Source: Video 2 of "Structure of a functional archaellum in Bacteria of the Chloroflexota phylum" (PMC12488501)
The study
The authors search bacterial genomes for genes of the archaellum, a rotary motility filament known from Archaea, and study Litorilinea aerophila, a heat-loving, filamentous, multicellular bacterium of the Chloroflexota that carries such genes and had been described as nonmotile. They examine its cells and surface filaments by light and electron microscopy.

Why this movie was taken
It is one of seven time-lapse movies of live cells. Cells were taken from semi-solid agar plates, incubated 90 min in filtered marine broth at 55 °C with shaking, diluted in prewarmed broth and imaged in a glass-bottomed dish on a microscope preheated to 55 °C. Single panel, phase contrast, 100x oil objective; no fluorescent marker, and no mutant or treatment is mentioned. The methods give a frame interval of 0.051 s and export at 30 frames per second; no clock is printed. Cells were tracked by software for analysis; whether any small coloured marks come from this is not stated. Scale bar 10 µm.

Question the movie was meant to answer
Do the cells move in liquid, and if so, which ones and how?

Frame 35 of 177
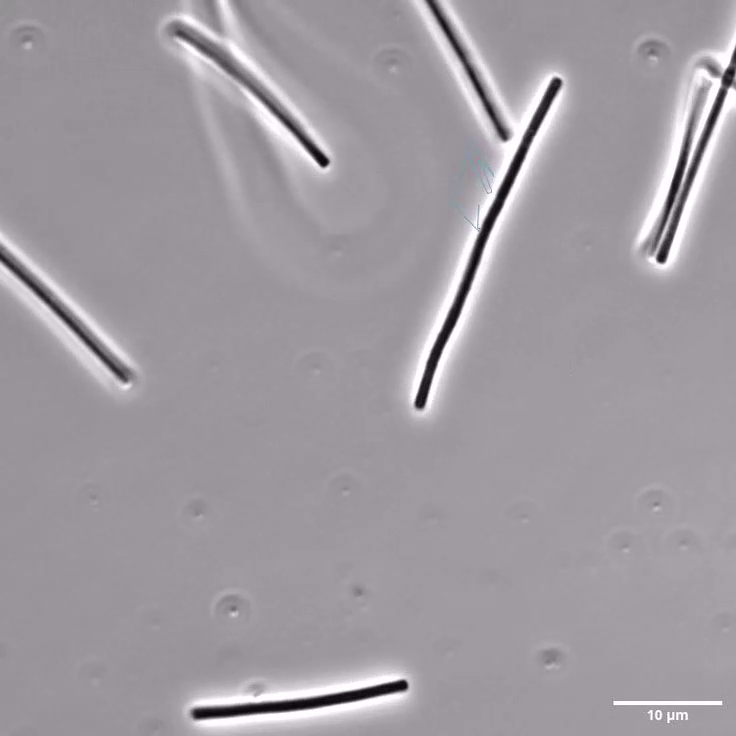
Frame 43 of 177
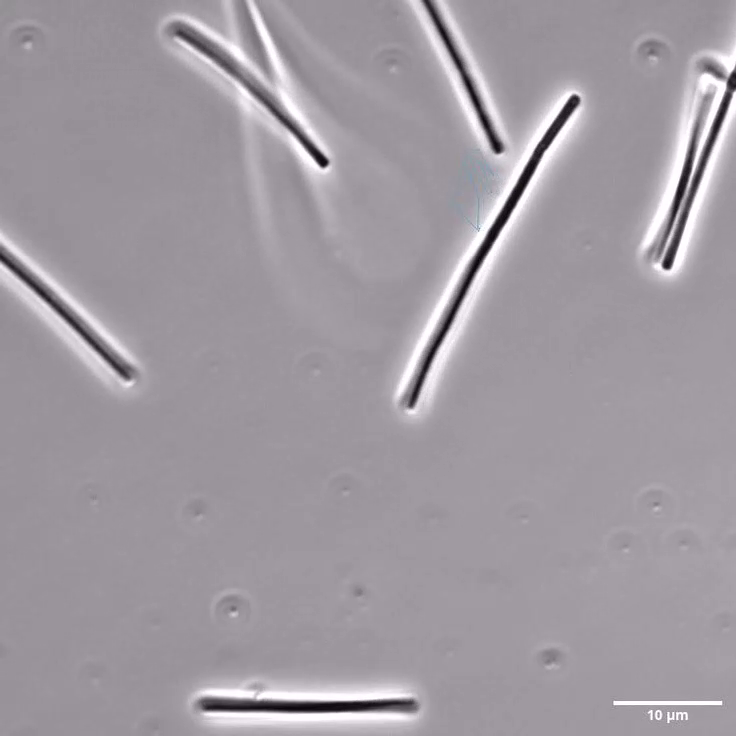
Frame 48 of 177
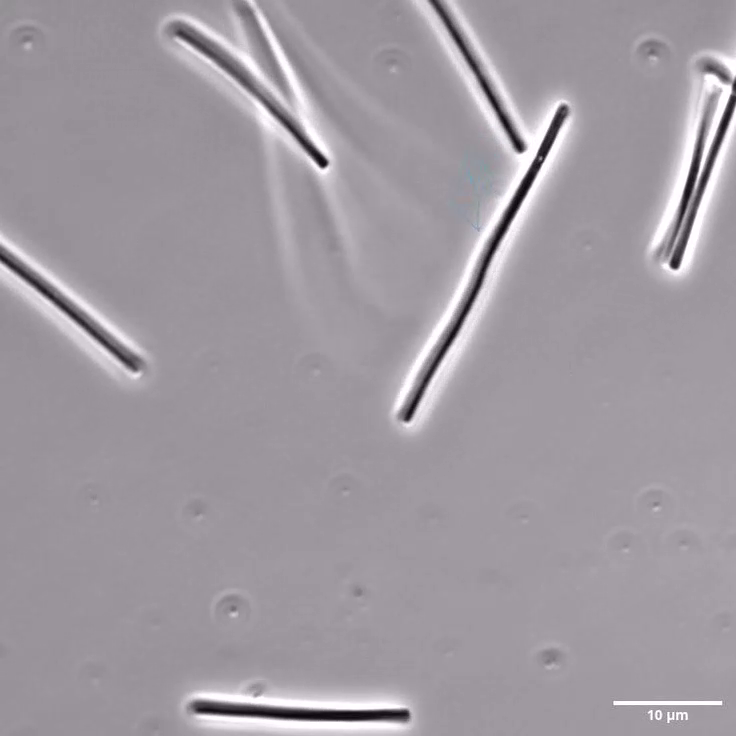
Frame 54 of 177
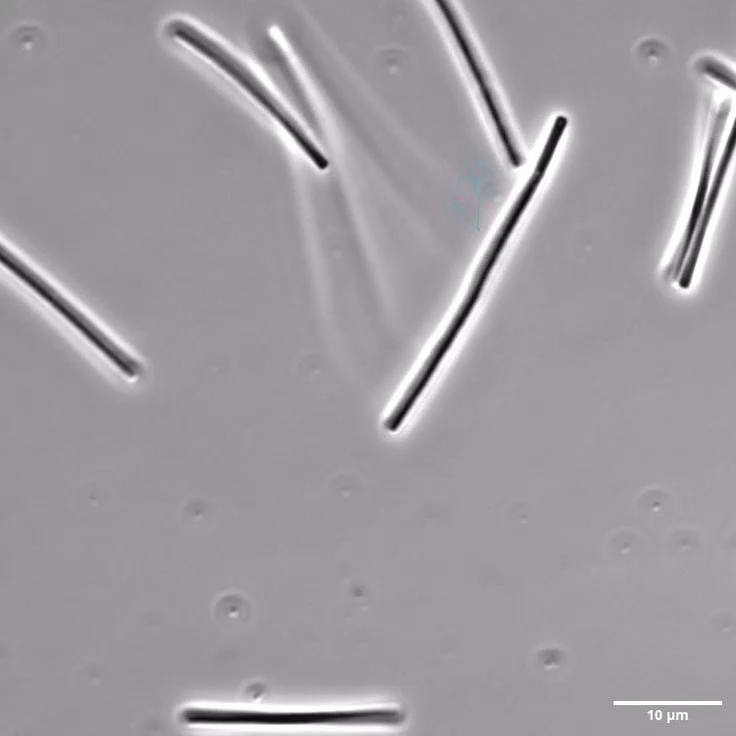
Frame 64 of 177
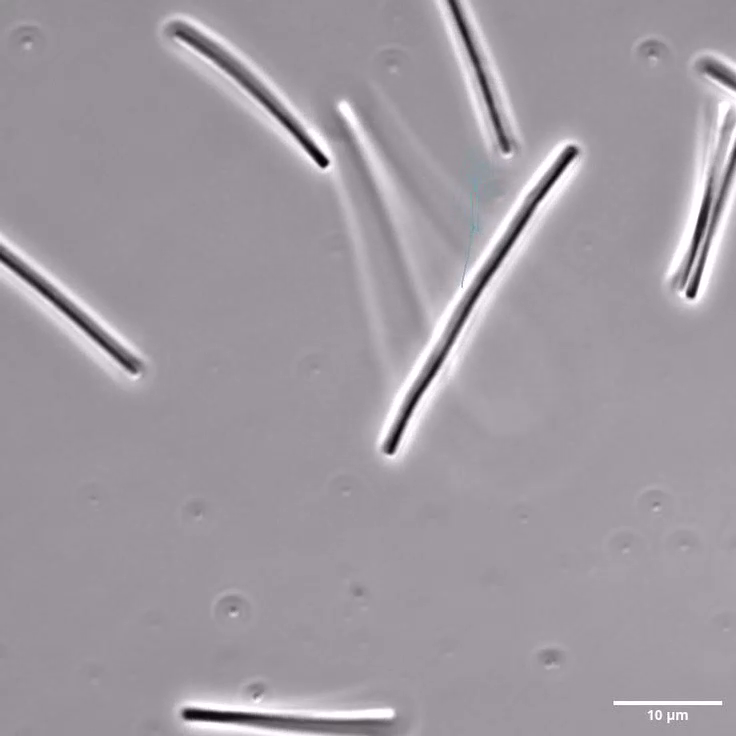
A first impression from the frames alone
Rolling persists while travel stops or slips backward, which two opposing end motors of the same kind cannot easily explain. Seen: the tilted rear segment and the notch keep cycling at about 2.6-2.8 turns per second, apparently in one direction, while both ends make no headway or slip back by 0.3-0.8 µm. Established physics: for a rigid helix of fixed handedness, thrust and torque are locked in sign whichever end of the body carries it. Two same-handed filaments at opposite ends whose thrusts cancel should therefore cancel their torques too. This weakens the summary's idea that end motors add torque while their thrusts cancel. Remaining explanations are inferences: archaella splayed or wrapped so that they give torque but little axial thrust, a reversible change of helix shape or handedness, thrust aimed out of plane, wall friction, or a brief opposing flow. Backward slip without a reversal of roll would be the strongest clue, but it is small and the ends blur.

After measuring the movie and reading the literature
A bacterial filament rolls steadily but advances unevenly
One 33 µm L. aerophila filament rolls in one sense at about 2.8 turns per second while its forward travel varies from almost nothing to about 2.5 µm per turn; a single neighbouring filament that makes no headway jitters as much over a third of a second, so it is not shown that the stalls are changes in its motors.

The cause of the stalls cannot be settled from this movie: it has no tracers for flow, no visible archaella and no height measurement. What follows concerns one filament.

It is a multicellular bacterium about 33 µm long, slightly bent, which makes its rolling visible. Tracing its centreline in frames 4-177 gives two shape components a quarter turn apart in all 22 sampled windows, so the body turns always in one sense: 24 turns, about 2.8 per second. The first reader was right that roll continues when travel nearly stops. In 3-4 of 23 turns it advances less than 0.3 µm, and in the slowest half-second windows it still rolls at about 2.5 per second, against 2.9 in the fastest. Pitching and end blur do not explain this: both ends agree and apparent length hardly changes. Backward slip is weak, between +0.03 and -0.43 µm for the worst turn.

The reader argues that stalls with roll count against two opposing end motors, since a rigid helix ties thrust to torque. The physics is sound, but the argument needs the stalls to be changes in thrust, and that is untested. Over seven frames, about one turn, a nearly parallel neighbour making no headway jitters as much: 0.79 against 0.75 µm. Drift plus such jitter would give about three nearly stalled turns in 23 (inference). An uneven advance beside a steady roll is then what one expects.

Several measurements go against this ordinary reading. There is only one such neighbour, and whether it is passive is unknown. Its jitter levels off, while the central filament's keeps growing to about twice that at one second and more, so the longer slow stretches are not covered. Advance per turn has negative correlations at two and three turns, and two of the four low turns are adjacent. Scatter is nearly five times thermal in variance. Wall contact, stirring and true thrust changes all remain; links to rear-end focus (-0.40) and to other filaments (-0.27 to 0.44) are too weak to choose.

None of the three other movies opened shows a clean free stall with rolling, though a long filament bends periodically in each. The paper reports swimming and body rotation, naming Videos 3 and 7, with no roll rates in the passages read; Fig. 4 has no motility plot. The nearest study opened is on Helicobacter suis, comparing speed with body rotation. What is left as new is small: one archaellum-bearing filament whose advance per turn varies while its roll goes on.

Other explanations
1. Real drops in thrust with torque kept (splayed or wrapped archaella, shape change, a second end bundle). For: points b, c, d above; low mean thrust for the torque (isolated-cylinder estimate 810 pN·nm against 0.10 pN, ratio about 8 µm; an order of 1 µm for a lone helix is my inference; no flow or wall correction). Against: short-lag match with the neighbour; no archaella seen. About 20%.

2. Wall contact or intermittent tethering. For: speed against rear-end brightness r = -0.40; lateral drift persists in late stalls. Against: lateral and axial speed uncorrelated per turn (-0.02). About 20%, untested directly.

3. Flow or stirring by passing filaments. For: out-of-focus filaments move obliquely past; correlation with other free filaments 0.29-0.44 (3 end tracks of 2 filaments), upper 0.31. Against: the left filament's end gives -0.27; few independent samples; no tracers. Counted within the leading reading.

4. Pitching or end blur: not the main cause; at most about 12 degrees by length (about 2%), and ends agree.

5. Roll reversal: excluded, 0 of 22 windows.

6. Chiral body as propeller: estimated at 0.014 µm per turn, too small.

7. Two same-handed end filaments cancelling thrust but adding torque: unlikely on established physics for equal rigid helices. The stalls do not test it, since they are not shown to be thrust changes; the source passages read do not propose it.

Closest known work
Nearest opened: PMC6158295 (passages read), bipolar Helicobacter suis, speed and body rotation for each run, slow modes when two bundles oppose; it notes bodies that seem not to rotate in those modes. Same comparison of speed with roll; it has visible flagella and a model. Left as new here: only that one archaellum-bearing filament shows turn-by-turn advance varying while its roll goes on.
PMC12488501 (source, opened): body rotation and swimming, no roll against advance.
PMC13319060 (passages read): L. aerophila envelope and polar archaellum; no roll kinematics in these passages.
PMC7332011 (passages read): Campylobacter jejuni, opposed and wrapped flagella; leaves open why two unwrapped ones do not cancel.
PMC7568532 (passages read): Caulobacter rosettes, slow rotation of a large load and wheel-like rolling near glass.
PMC6534597 (abstract only): archaellar motor torque 160 pN·nm; 810 pN·nm would need about five (inference).

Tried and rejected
Threshold segmentation gave centroids biased by touching cells and ghosts; replaced by ridge tracing. Upper-filament tracks in checks jumped onto the central filament near frame 25 and are discarded; redone for frames 62-177. Video 3 upper-tip track unusable after frame 243. Jumps in Video 1 and 7 tracks were median-filtered. Speed against length (r = -0.19), mid-body (-0.04) and front brightness (0.23) show no clear link. Internal texture leaves the central jitter at 0.76-0.82 µm and the neighbour's at 0.78-0.81. Aliasing of a faster roll is unlikely, as frames are sharp (inference). Dropped frames and the true interval could not be tested beyond non-zero frame differences. My first draft said the low turns were isolated and without memory; the lag correlations and adjacent low turns do not allow that.

